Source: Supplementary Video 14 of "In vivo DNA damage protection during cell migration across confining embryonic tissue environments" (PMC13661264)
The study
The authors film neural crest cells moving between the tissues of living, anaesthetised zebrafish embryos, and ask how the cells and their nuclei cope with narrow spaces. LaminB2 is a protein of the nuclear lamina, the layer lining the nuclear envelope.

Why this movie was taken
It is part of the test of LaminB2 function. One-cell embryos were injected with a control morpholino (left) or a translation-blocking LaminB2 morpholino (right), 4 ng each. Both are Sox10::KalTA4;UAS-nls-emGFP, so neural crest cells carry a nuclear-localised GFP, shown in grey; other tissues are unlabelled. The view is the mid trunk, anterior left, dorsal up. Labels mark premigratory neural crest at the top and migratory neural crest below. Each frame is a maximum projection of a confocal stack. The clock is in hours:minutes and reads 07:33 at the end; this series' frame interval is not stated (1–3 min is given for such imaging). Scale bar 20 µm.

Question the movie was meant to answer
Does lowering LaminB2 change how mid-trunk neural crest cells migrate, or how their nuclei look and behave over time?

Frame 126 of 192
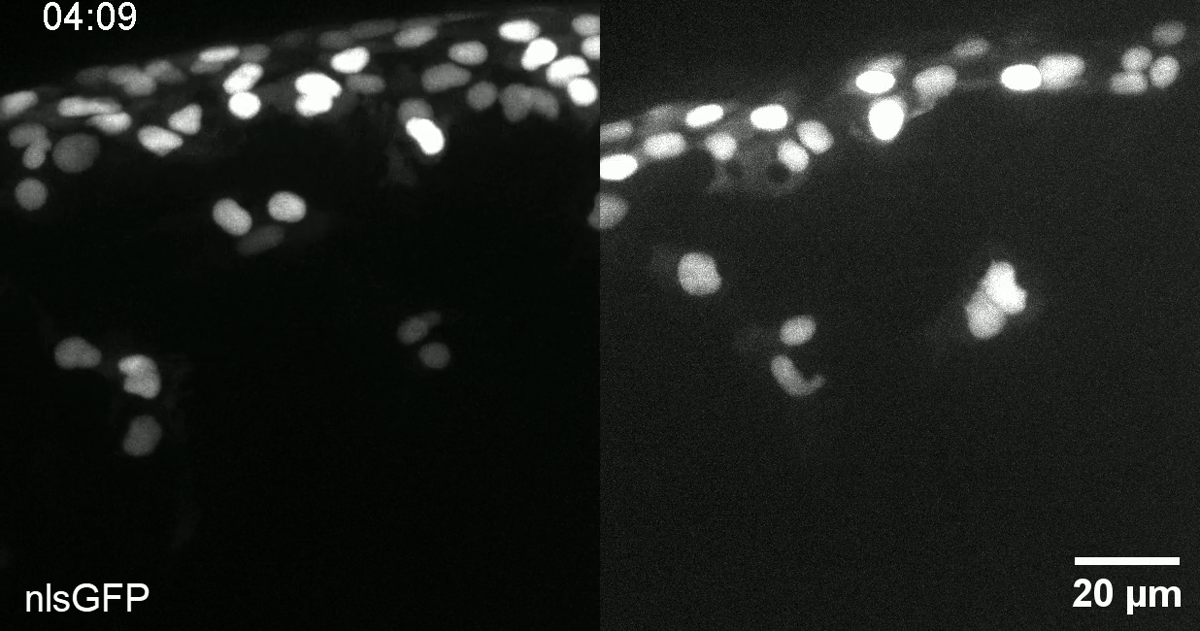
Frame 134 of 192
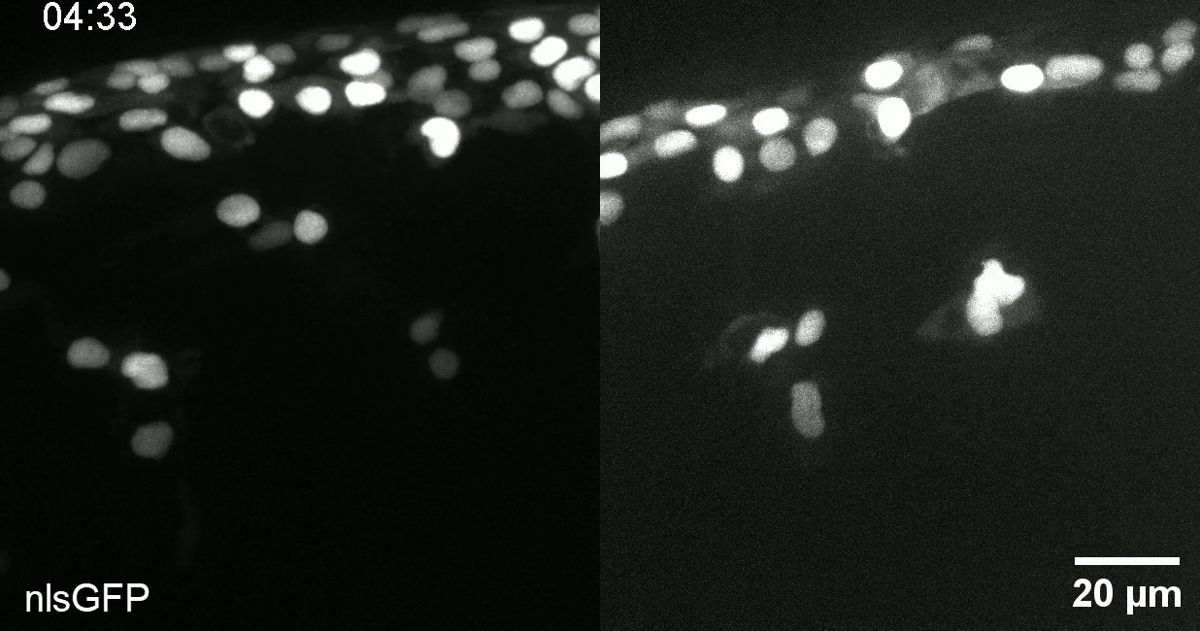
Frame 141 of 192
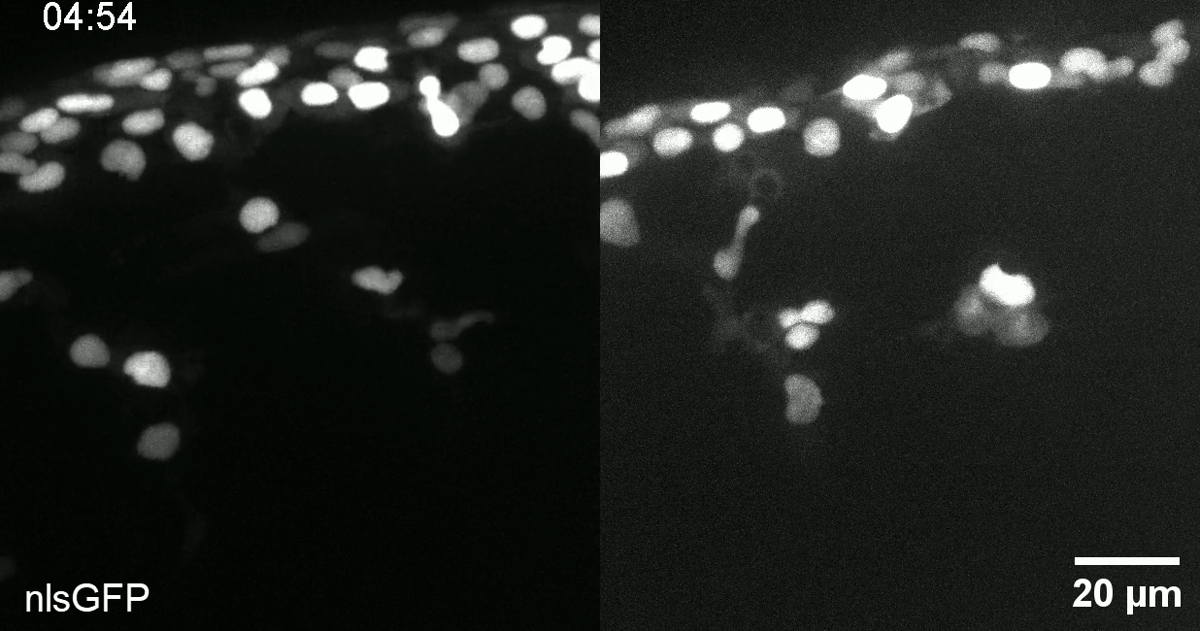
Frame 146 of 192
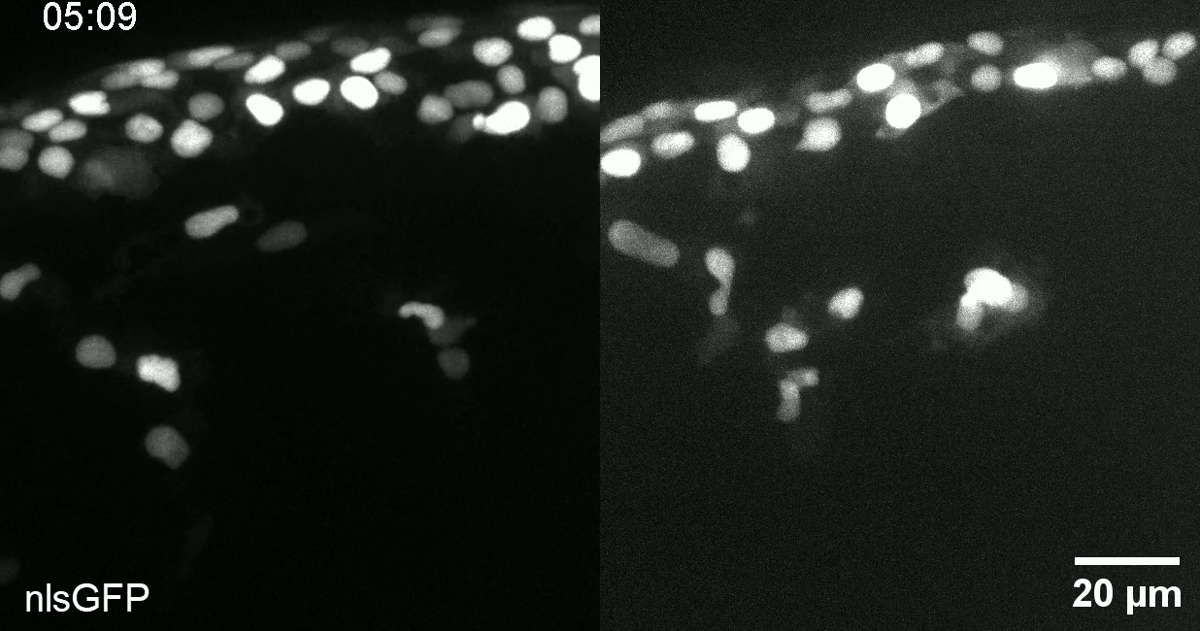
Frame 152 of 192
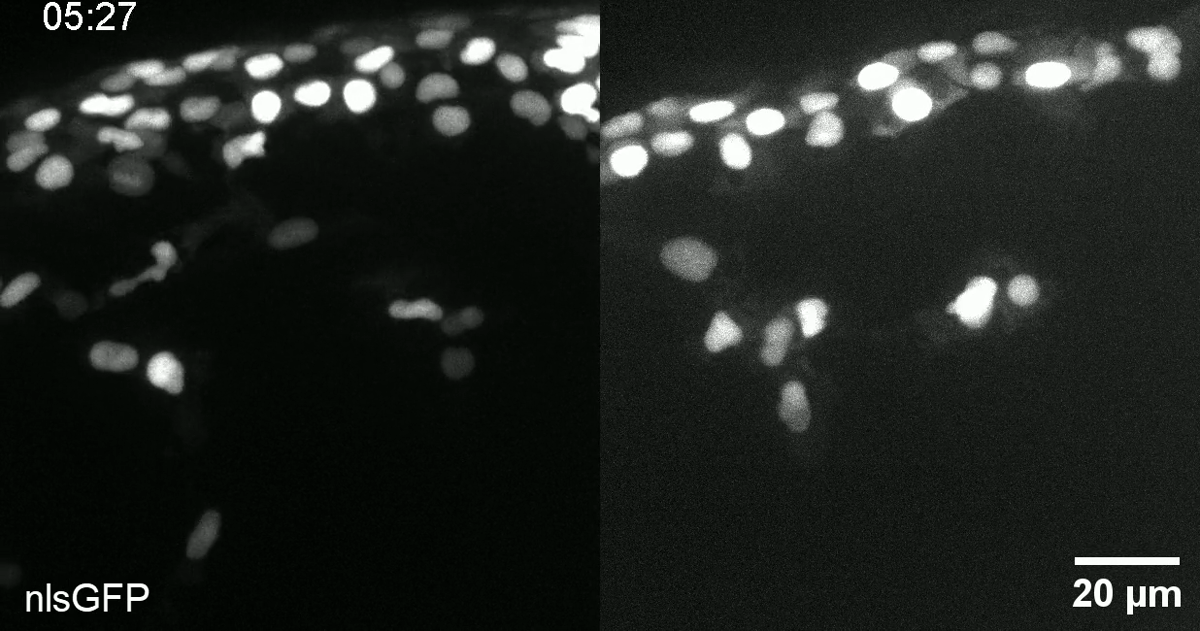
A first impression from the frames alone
Sister crest cells differ after one division: one re-accumulates bright reporter and stays, the dimmer one migrates. Seen: the plate at 03:48 gives two nuclei by 04:09. By 04:30-04:33 the anterior daughter is clearly brighter than the posterior one. The posterior daughter descends from 04:42 as a thin dumbbell, while the anterior one stays round beneath the row to the end, over three hours after division. Inference: the sisters may have inherited unequal cytoplasm or reporter, re-imported at different rates, or taken different roles. Unequal leader/follower daughters are known in trunk crest, but a link between nuclear re-import and departure would be new. This is one pair, and three nearby nuclei make the identities less than certain.

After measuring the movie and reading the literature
Twin crest cells part, but start equally bright
After one neural crest cell divides in a LaminB2-depleted zebrafish embryo, one daughter stays and the other squeezes away, but the two start about equally bright, the leaver dims for some minutes and largely brightens again before it goes, and in two of four pairs checked the leaver was the brighter twin.

The deciding test comes first: whether the dim spell is loss of reporter or a change of depth needs raw z-stacks, and only maximum projections exist here. Its cause is therefore untested.

What is seen is one division and one parting. The cell below the dorsal row reaches metaphase at frames 118-120 and splits by 122. The anterior daughter stays to the last frame and the posterior one leaves as a dumbbell around 137-141. The tracks are continuous, which largely settles the reader's doubt about identity.

The proposed link to inheritance or re-import is not supported. At cytokinesis the leaver holds 1.03 times the projected signal of its sister (0.92-1.16 under outline jitter), and in 7 of 7 frames 122-128 its nucleus is equal or brighter in a fixed aperture. Summed nuclear signal is less tidy: it favours the stayer at frames 122-124 (down to 0.84) and the leaver at 125-128 (up to 1.17).

The gap opens later. The posterior nucleus falls from 202 to 144 over frames 131-134 and returns to 195 by 137, before the squeeze; by sum, recovery is partial, and the stayer is clipped at white. One neighbour dims in the same frames and another does not; relative edge sharpness is unchanged. A change of depth, tilt or thickness is my preferred inference, but a small leak is not excluded. The source paper reports leakage in deforming migratory nuclei and none in premigratory ones.

Four pairs were compared before movement. In the control half, the sister that leaves at about frame 136-141 was equal to or brighter than the stayer (0.99-1.19, frames 93-135) and fell to about 0.8 only as it deformed. In Supplementary Video 15 the advancing sister was brighter by median (1.06-1.30) with nearly equal sums. In a second morphant pair the advancing sister was dimmer (0.86-0.95, frames 112-122), though larger in area and equal in sum; this one case goes with the reader's idea. So 1 of 4 leavers was dimmer by median. That is enough to deny a simple rule, not to measure any correlation, and it says nothing about LaminB2.

Sisters with different migratory roles are already described in zebrafish trunk crest, from premigratory progenitors (PMC9129880) and migrating leaders (PMC9214262), by size, Notch and cell cycle. The source text describes nls-emGFP return after mitosis without a sister comparison in the passages read, though its figures could not be viewed. What remains is one short, unexplained dip in one nucleus.

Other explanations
1. Unequal inheritance of reporter. Against: whole-cell P/A 1.03 (0.92-1.16). Not excluded: small inequality or unequal volume, hidden by projection. About 0.07.
2. Different re-import rates. Against: aperture P/A at least 1.00 in 7 of 7 frames f122-128. For: summed nuclear signal favours the stayer at f122-124 (0.98, 0.93, 0.84), but it reverses at f125-128. About 0.07.
3. Transient nucleo-cytoplasmic leak before departure. For: P's summed signal falls about 23% (140k to 108k) and partly recovers; the ring around P reads higher than around A at f134 only (62 against 49), though the centre used there is off the nucleus. The paper reports a small leak at deformation, which a referee put at about 5%. Against: P is round at the dip; the other cytoplasm patch shows no clear rise (22-28); the paper reports no relocalization in premigratory nuclei. About 0.25.
4. Leader/follower asymmetry as cause of the different behaviour. Known in this tissue; untestable here without a Notch, cell-cycle or membrane marker. It is a separate question from brightness.
5. Identity swap. Against: continuous tracks. About 0.05.

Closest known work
PMC9214262 (opened, passages and asymmetric-division section), nearest: migrating leader divides to a larger distal leader and smaller proximal follower (25 divisions), behaviour differing within 20 min; 44 follower divisions scored as symmetric. Same: sisters part in behaviour after one division. Differs: size and volume, no nuclear re-import; leaders already migrating.
PMC9129880 (opened, passages): one premigratory progenitor per segment divides into large leader and smaller follower; others symmetric. Same: premigratory division, different roles. Differs: size, Notch and cell cycle as correlates.
PMC8491657 (abstract only): unequal sibling nuclei in Drosophila neural stem cells.
PMC13661264 (source, opened): nls-emGFP drop at deformation, no sister comparison found.
What is left as new: only one unexplained dip in one nucleus.

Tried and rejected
First dip detector missed the known dip and was discarded. A looser one finds it, with 6 premigratory flags in 3396 control track-frames and 21 in 2587 morphant ones. This goes against treating the dip as unique; the flags may include mitoses, image-edge losses and tracking swaps, were not classified, and support no group difference. The automatic control-pair track of a check collapsed onto one nucleus by f110 and was replaced by a check. My first claim that the leaver's whole-cell signal was 10% higher did not survive outline jitter (1.03). My first wording, that brightness predicts nothing, is withdrawn as too wide for four pairs. P after f140 is fragmented by segmentation. Cytoplasm patches are crude and can fall partly outside a cell.

